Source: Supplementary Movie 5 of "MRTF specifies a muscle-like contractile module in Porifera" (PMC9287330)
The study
The authors use small, transparent juveniles of the freshwater sponge Ephydatia muelleri, grown in the lab from gemmules. Sponges have no recognised muscles or neurons but can move their tissues and change the width of their internal water canals. The authors test how this is regulated, using drugs and time-lapse imaging.

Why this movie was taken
It tests two drugs in combination. The sponge was pretreated with ML-7, an inhibitor of myosin light-chain kinase (MLCK; 1 µM in the paper), then given thapsigargin, a SERCA pump inhibitor used to raise cytoplasmic calcium (1 nM). The methods describe adding thapsigargin after 5 min of imaging, but the exact moment in this movie is not stated. Single panel, greyscale transmitted light, no fluorescent marker; one whole sponge attached to a dish. The printed clock runs from 00:00 to 60:00 (read as min:s), about 20 s per frame. No scale bar is shown.

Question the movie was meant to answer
What, if anything, happens to the sponge's body and canals over an hour when thapsigargin is given with MLCK inhibited?

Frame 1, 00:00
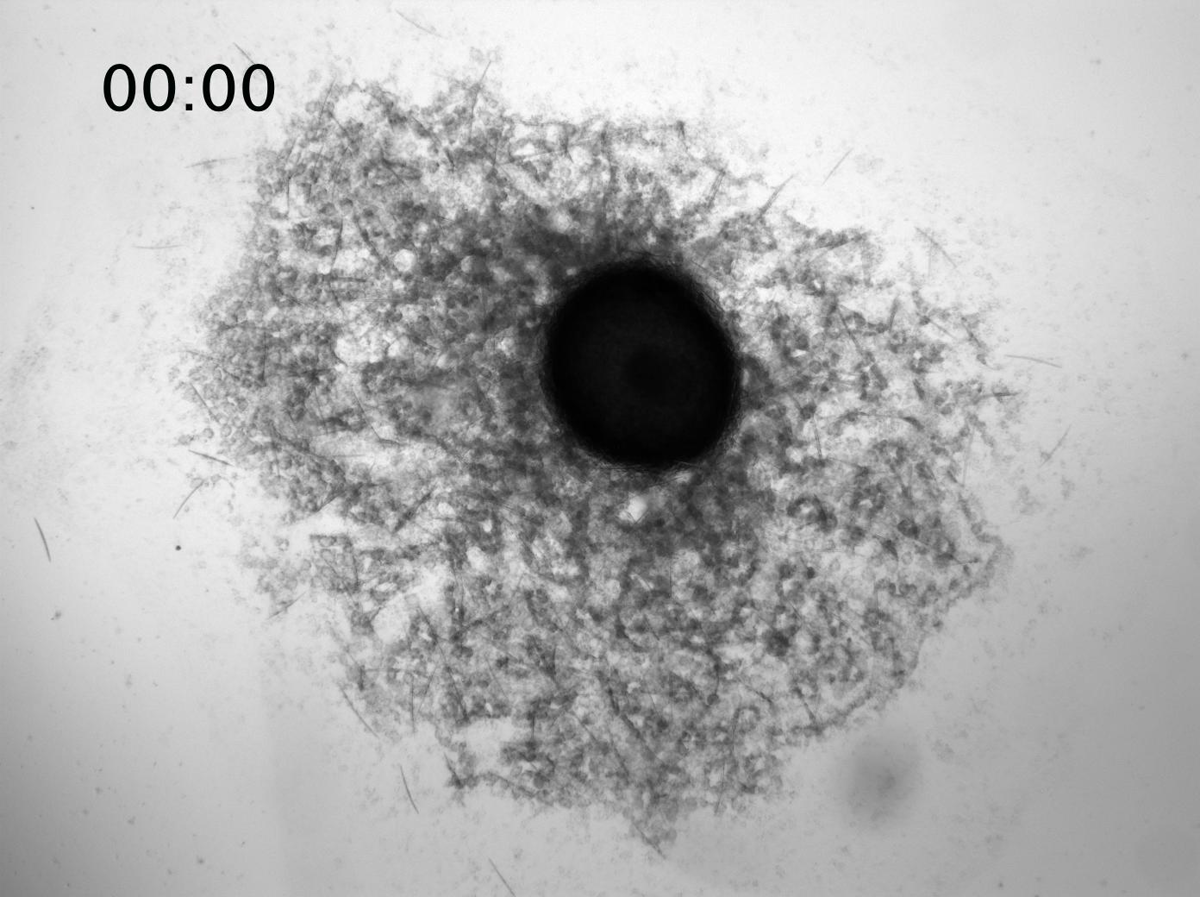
This is a juvenile *Ephydatia* that has grown out of its gemmule, whose opaque husk still sits near the centre of a thin sheet of tissue attached to the dish. The small dark, rounded bodies packed through the sheet are probably choanocyte chambers, where beating flagella drive water from incurrent into excurrent canals. The paler gaps between them fit canals and thin tissue, and the needles are silica spicules. Beyond the chamber-bearing margin a faint film dotted with single cells runs on to its own edge, so the sponge, probably as bare pinacoderm, covers more of the dish than the dense tissue shows. No osculum can be identified with confidence.

Sponges lack muscle, but from other work their epithelial pinacocytes, especially in the outer "tent" over the body, carry actomyosin bundles that shorten and reshape the canals. In the usual animal pathway, calcium-calmodulin activates MLCK, which phosphorylates myosin's regulatory light chain. Thapsigargin stops SERCA refilling the calcium stores, so calcium should rise in the cytoplasm, while ML-7 should block the step from calcium to myosin. If contraction depends on MLCK, the tissue should stay still despite the calcium; if it contracts, calcium has another route or the block is incomplete.

For now the sponge is broadly spread, with many pale spaces open and no sign of collapse around the husk. ML-7 is already present, so this is a drugged baseline, and one frame cannot show its tone or whether it is pumping.

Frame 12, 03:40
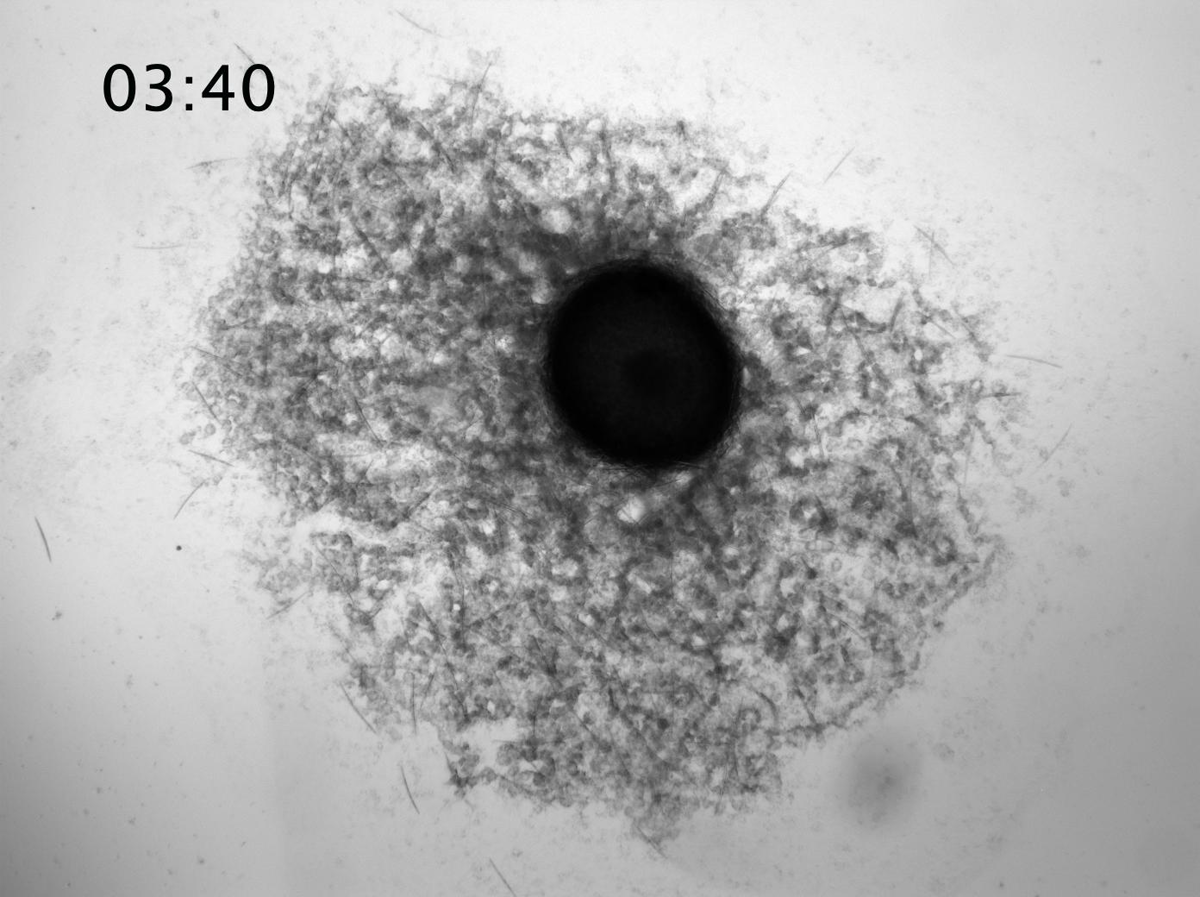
The sponge is redistributing its internal spaces while the outline of its chamber-bearing tissue holds still, so the tissue is not immobile even with MLCK inhibited. Several broad pale gaps in the sheet, most clearly those away from the husk on its left side, gradually shrink and break up as darker chamber-bearing tissue fills in between them. Meanwhile, a few spaces beside the husk become clearer, and the one just below it lengthens into a short channel. The dense margin and the loose spicules around it barely move, so this is local canal reshaping, not whole-body retraction.

If thapsigargin was added at 5 min, as the methods say, this precedes it and is drift under ML-7. The clock may not match, though: in the paper's companion movie of thapsigargin without ML-7, the contraction already starts between 03:40 and 04:00. Here the change runs smoothly from the start, with no such step. Narrowing some canals could push water into others, as in the normal contraction of *Ephydatia*, where excurrent canals expand, presumably while incurrent canals narrow (PMC11883242). That would suggest incomplete inhibition or another route to myosin, but passive settling of the tent or changes in water pressure could look the same.

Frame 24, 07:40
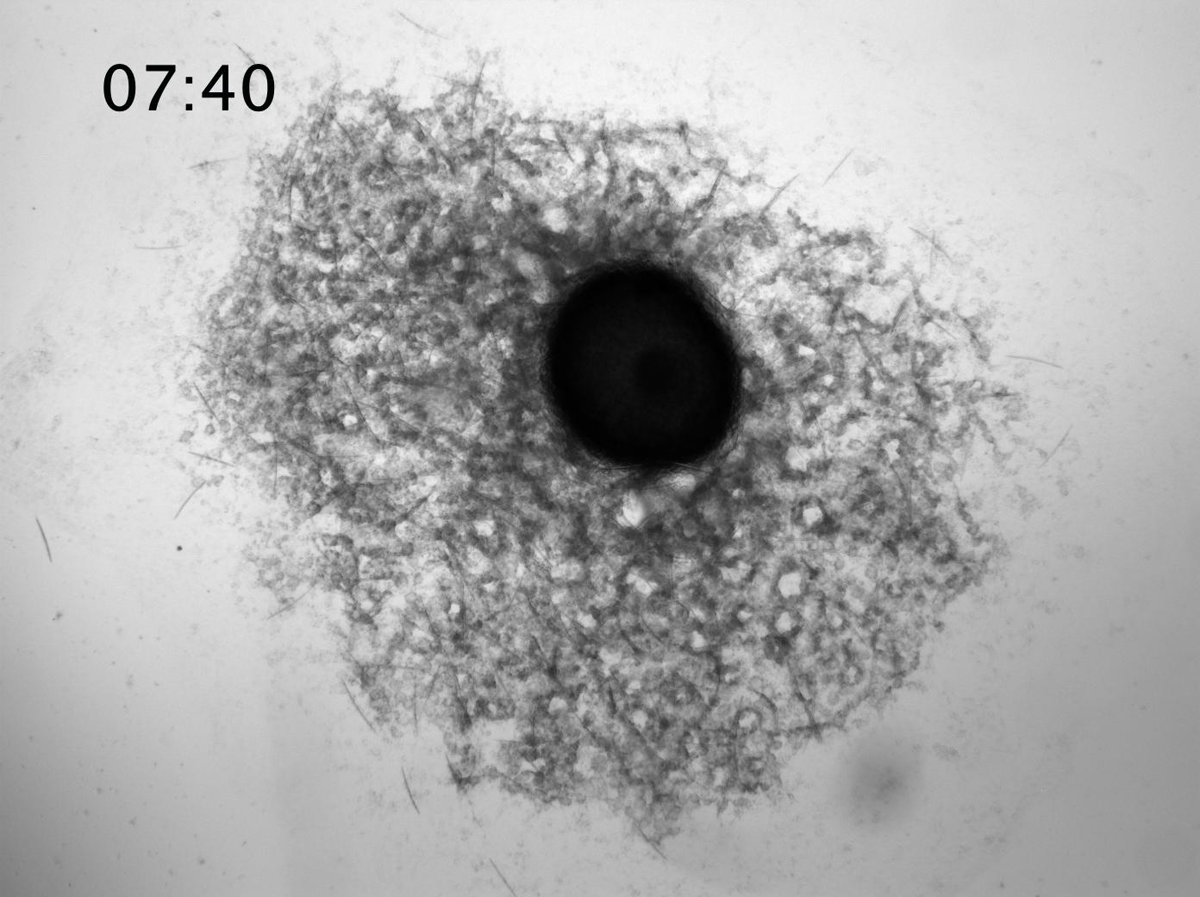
The sponge's inner spaces are becoming rounder and more sharply bounded, while its dense margin and anchored spicules stay nearly in place. Small, clear lumens open one after another in the tissue below and to the right of the husk. A few are visible by about 04:40, and they are larger and more numerous by 07:40, with smaller ones on the left. Over the same minutes the broad, ragged pale gap near the lower-left margin keeps filling with darker tissue.

Round lumens suggest water pressing outward on canal walls, so water is probably being shifted from wide outer spaces into excurrent canals as the tent tightens or sinks. This would resemble the early, inflating phase of a normal contraction, but canal identity cannot be confirmed here and relaxing walls could also widen.

The lumens emerge around the nominal thapsigargin addition, so raised calcium may contribute. Because the gaps were already filling earlier, timing alone cannot show that the drug caused this, or that myosin is active despite ML-7. The contrast with the companion sponge given thapsigargin without ML-7 is strong: by 07:40 its tissue has drawn into dark strands and most of its small lumens have gone, whereas here lumens are opening.

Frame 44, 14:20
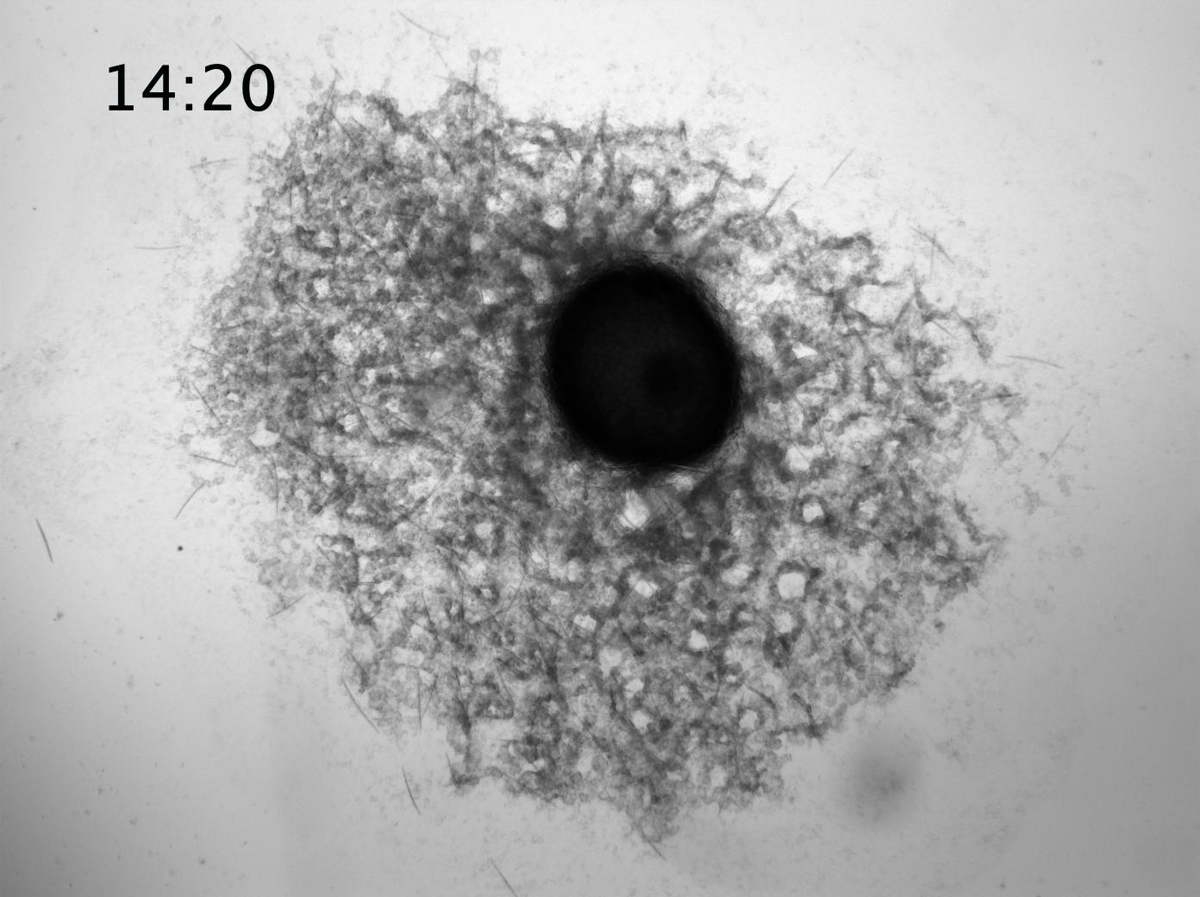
The sponge keeps most of the spaces it opened earlier and adds a few more, without going into a whole-body contraction. The rounded lumens below and to the right of the husk persist, some slightly wider and sharper. Another space widens near the left margin and one clears just above the husk, while a pale patch against the husk's lower edge is partly covered by darker tissue. Toward the upper right, chamber-bearing tissue gathers into more distinct cords around broad pale spaces. These changes creep along and slow down, with no sudden phase. The dense margin is almost still, although its tip at the lower right has drawn in by a few percent of a husk diameter since the start.

If thapsigargin went in at 5 min, the tissue has had about nine minutes of it without a clear burst of contraction. In the companion movies, a sponge given thapsigargin alone, and one given it after the nitric-oxide-synthase inhibitor L-NAME, are both contracted by this time. That favours ML-7 uncoupling calcium from myosin over a generally weak dose, though calcium was not measured in this animal. The lasting lumens suggest sustained water pressure or relaxed walls. The cords could reflect residual tension, or cells shifting as the spaces widen, so some myosin activity cannot be excluded.

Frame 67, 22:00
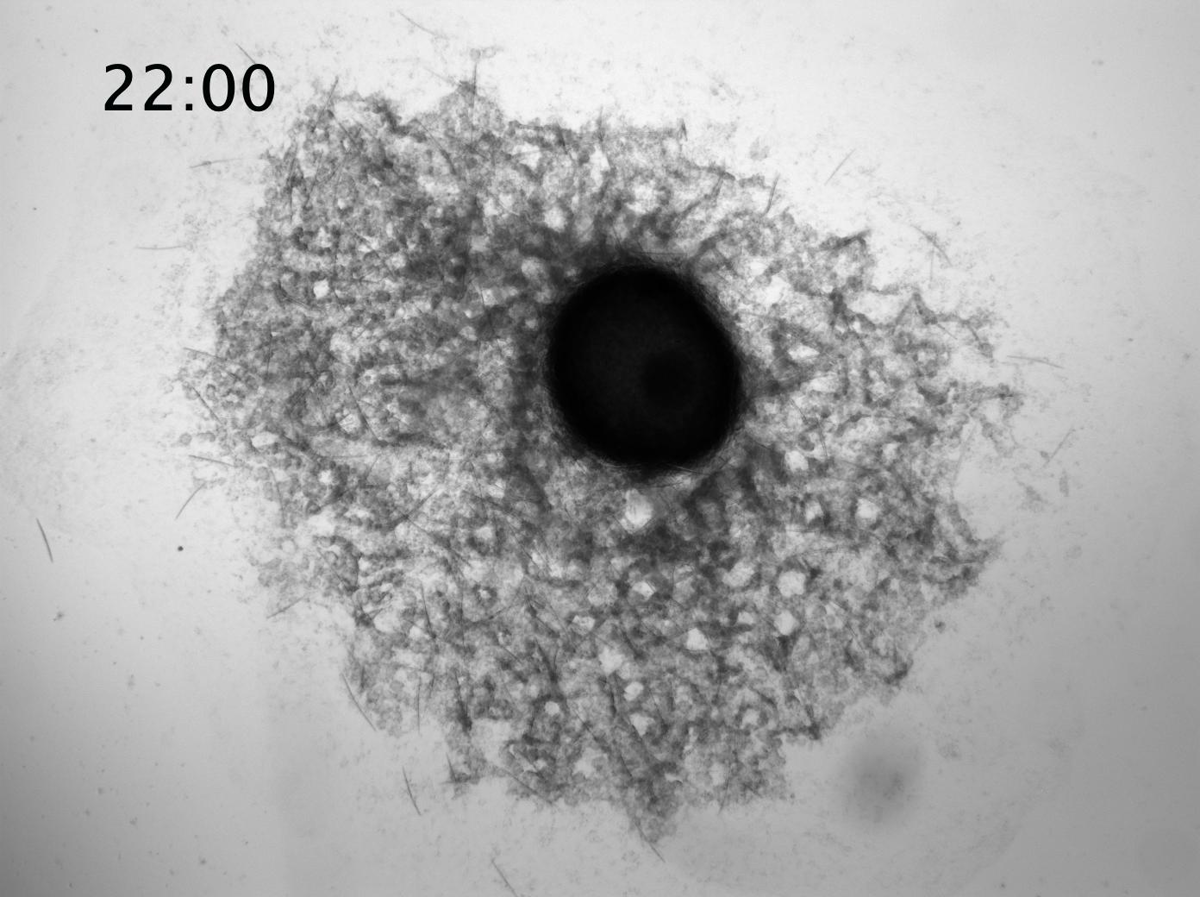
The sponge keeps condensing its tissue slowly and unevenly, still without a coordinated contraction. Above the husk, chamber-bearing tissue gathers into darker strands radiating from it, and the spaces between them become clearer. To the left, the tissue draws into short bands, while the open space near the margin narrows slightly. Most rounded lumens below and to the right persist, and another opens farther right, so the canals are changing locally rather than emptying together.

The edges are no longer wholly still. The fringe of the chamber-bearing tissue thins or draws in along parts of the upper left and right sides, leaving a sharper boundary, although the dense footprint shrinks by only about 1%. Beyond it, the free edge of the thin outer film on the right starts to withdraw toward the body, while single cells crawl within the film.

This gradual gathering suggests some tension remains, perhaps from incompletely blocked MLCK or from another kinase such as ROCK, which can promote myosin phosphorylation in other animals. Cell crawling, loosening attachment or a settling tent could also produce it. About 17 minutes after the nominal thapsigargin addition, the companion sponge without ML-7 is still contracted. The absence of a sharp contraction here fits a block between calcium and myosin, though these are single animals.

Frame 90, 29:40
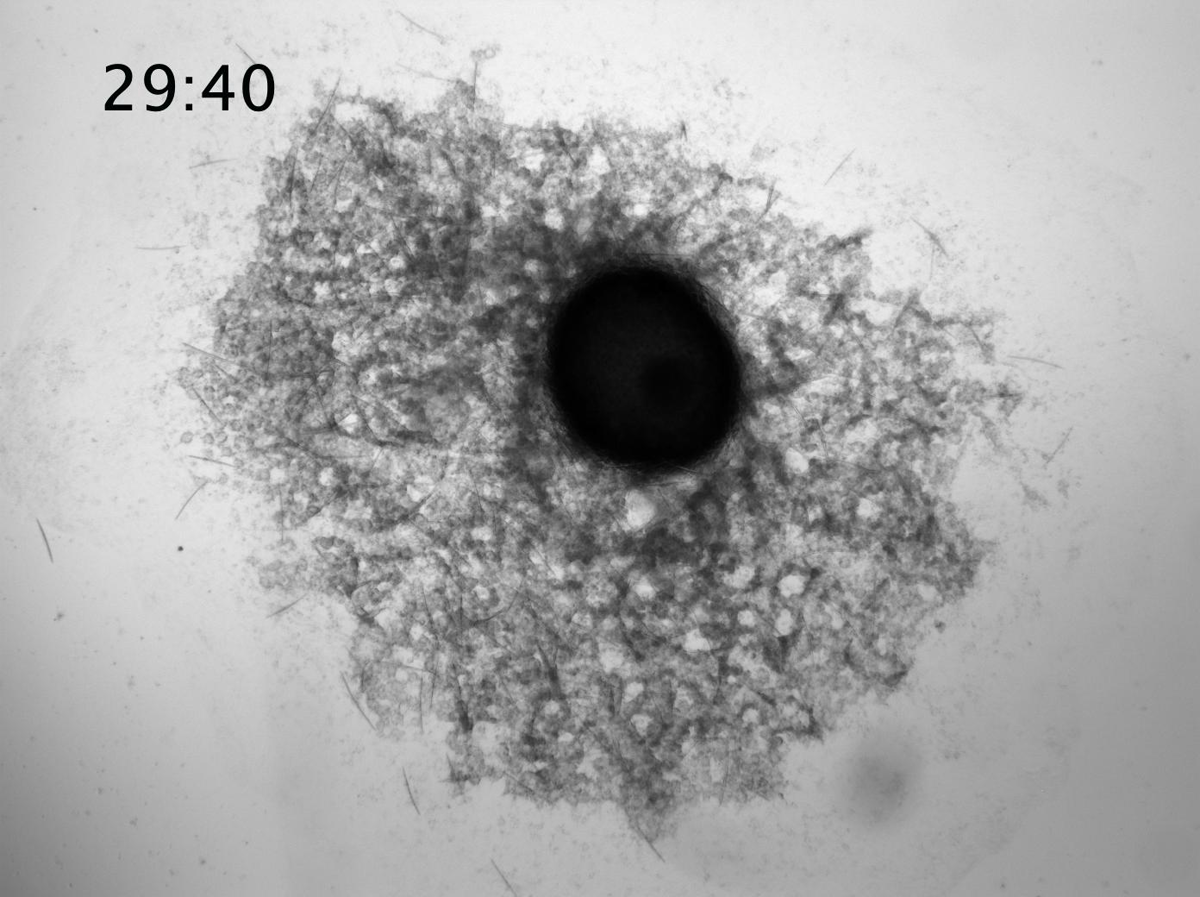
The sponge is still exchanging open space between neighbouring parts of its canal system rather than contracting as a whole. On the left, the clear space near the margin, already narrowing earlier, closes almost completely, and a rounded lumen farther in shrinks late in the interval while several small ones open beside it. Above and to the left of the husk, the separate dark strands thicken and partly merge into a denser collar. To the right of the husk, some sharp lumens become less distinct, yet those below it largely persist and the one against its lower edge stays open. The dense margin creeps inward at the upper side and on the right, where a notch opens, and the film edge beyond it keeps withdrawing.

Because neighbouring lumens change in opposite directions, local wall movement or water redistribution fits better than one tissue-wide pull. Tissue above the husk shifts toward it by about 1% of a husk diameter, so the collar probably forms partly by inward drawing under residual tension, though stacking as the tent settles may add to it. Nearly 25 minutes after the nominal thapsigargin addition there is still no abrupt response, while the companion sponge without ML-7 has contracted and largely reopened. A delayed, synchronised contraction has not appeared, though slow, weak myosin activity remains possible.

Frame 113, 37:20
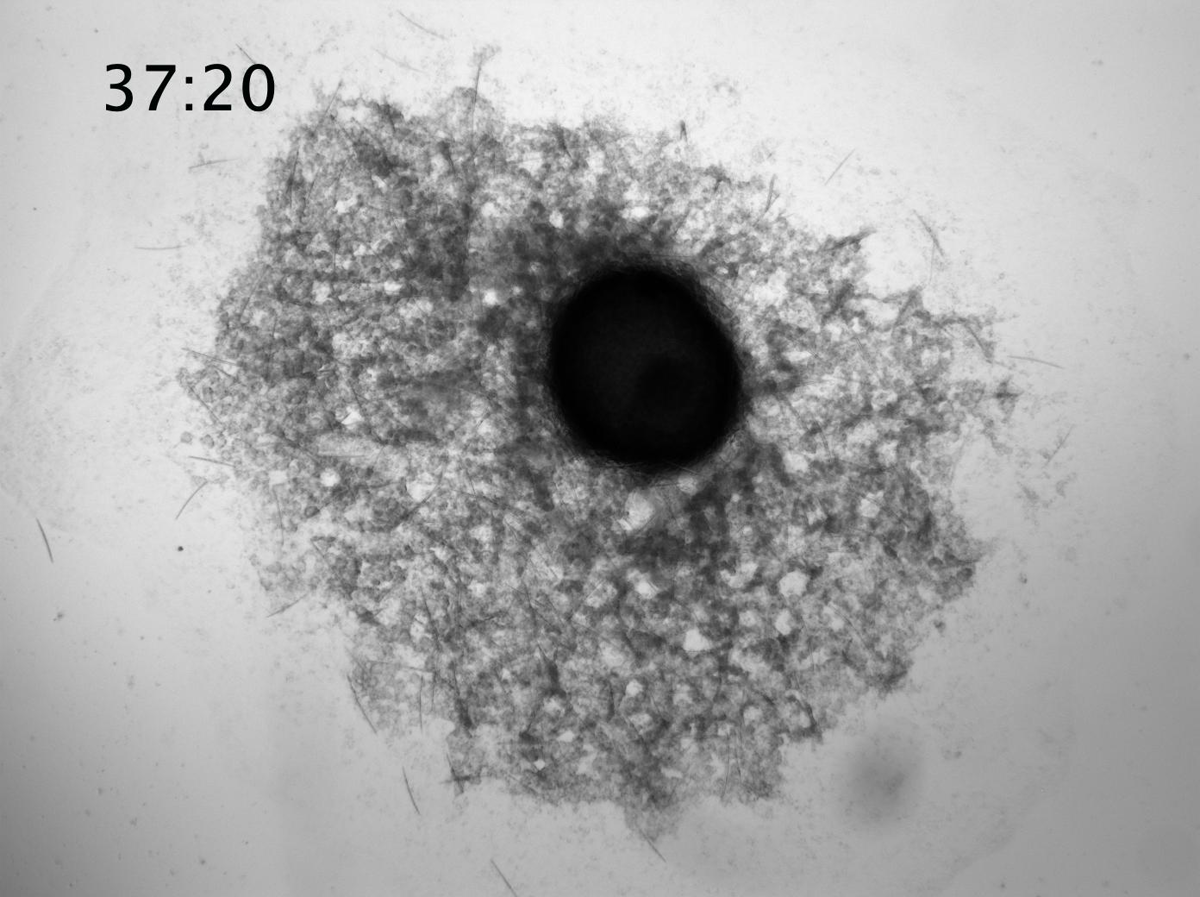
The sponge is closing some small spaces in its upper half while keeping many lower lumens open, so its canals still act regionally rather than as one contracting unit. To the upper left, the small lumens that had opened between short tissue bands gradually shrink or blur, and the bands blend into a more even, chamber-packed sheet. Some clear spaces above the husk and toward the right margin also diminish, and the collar above and to the left of the husk stays dense, though one small lumen opens at its left edge. Below the husk, several rounded lumens persist, and one toward the lower left becomes rounder.

The margin keeps creeping inward, by about 1% of a husk diameter at its upper and lower-right tips, and the film edge on the right withdraws several times faster. The upper tissue continues to shift slowly toward the husk, so its filling-in comes with a weak inward pull. Slow wall narrowing from residual tension could do this, as could loosening attachment, the tent sinking or chambers shifting as water drains. Some 32 minutes after the nominal thapsigargin addition, there is still no abrupt, body-wide response, consistent with MLCK being needed for one but not proof of it.

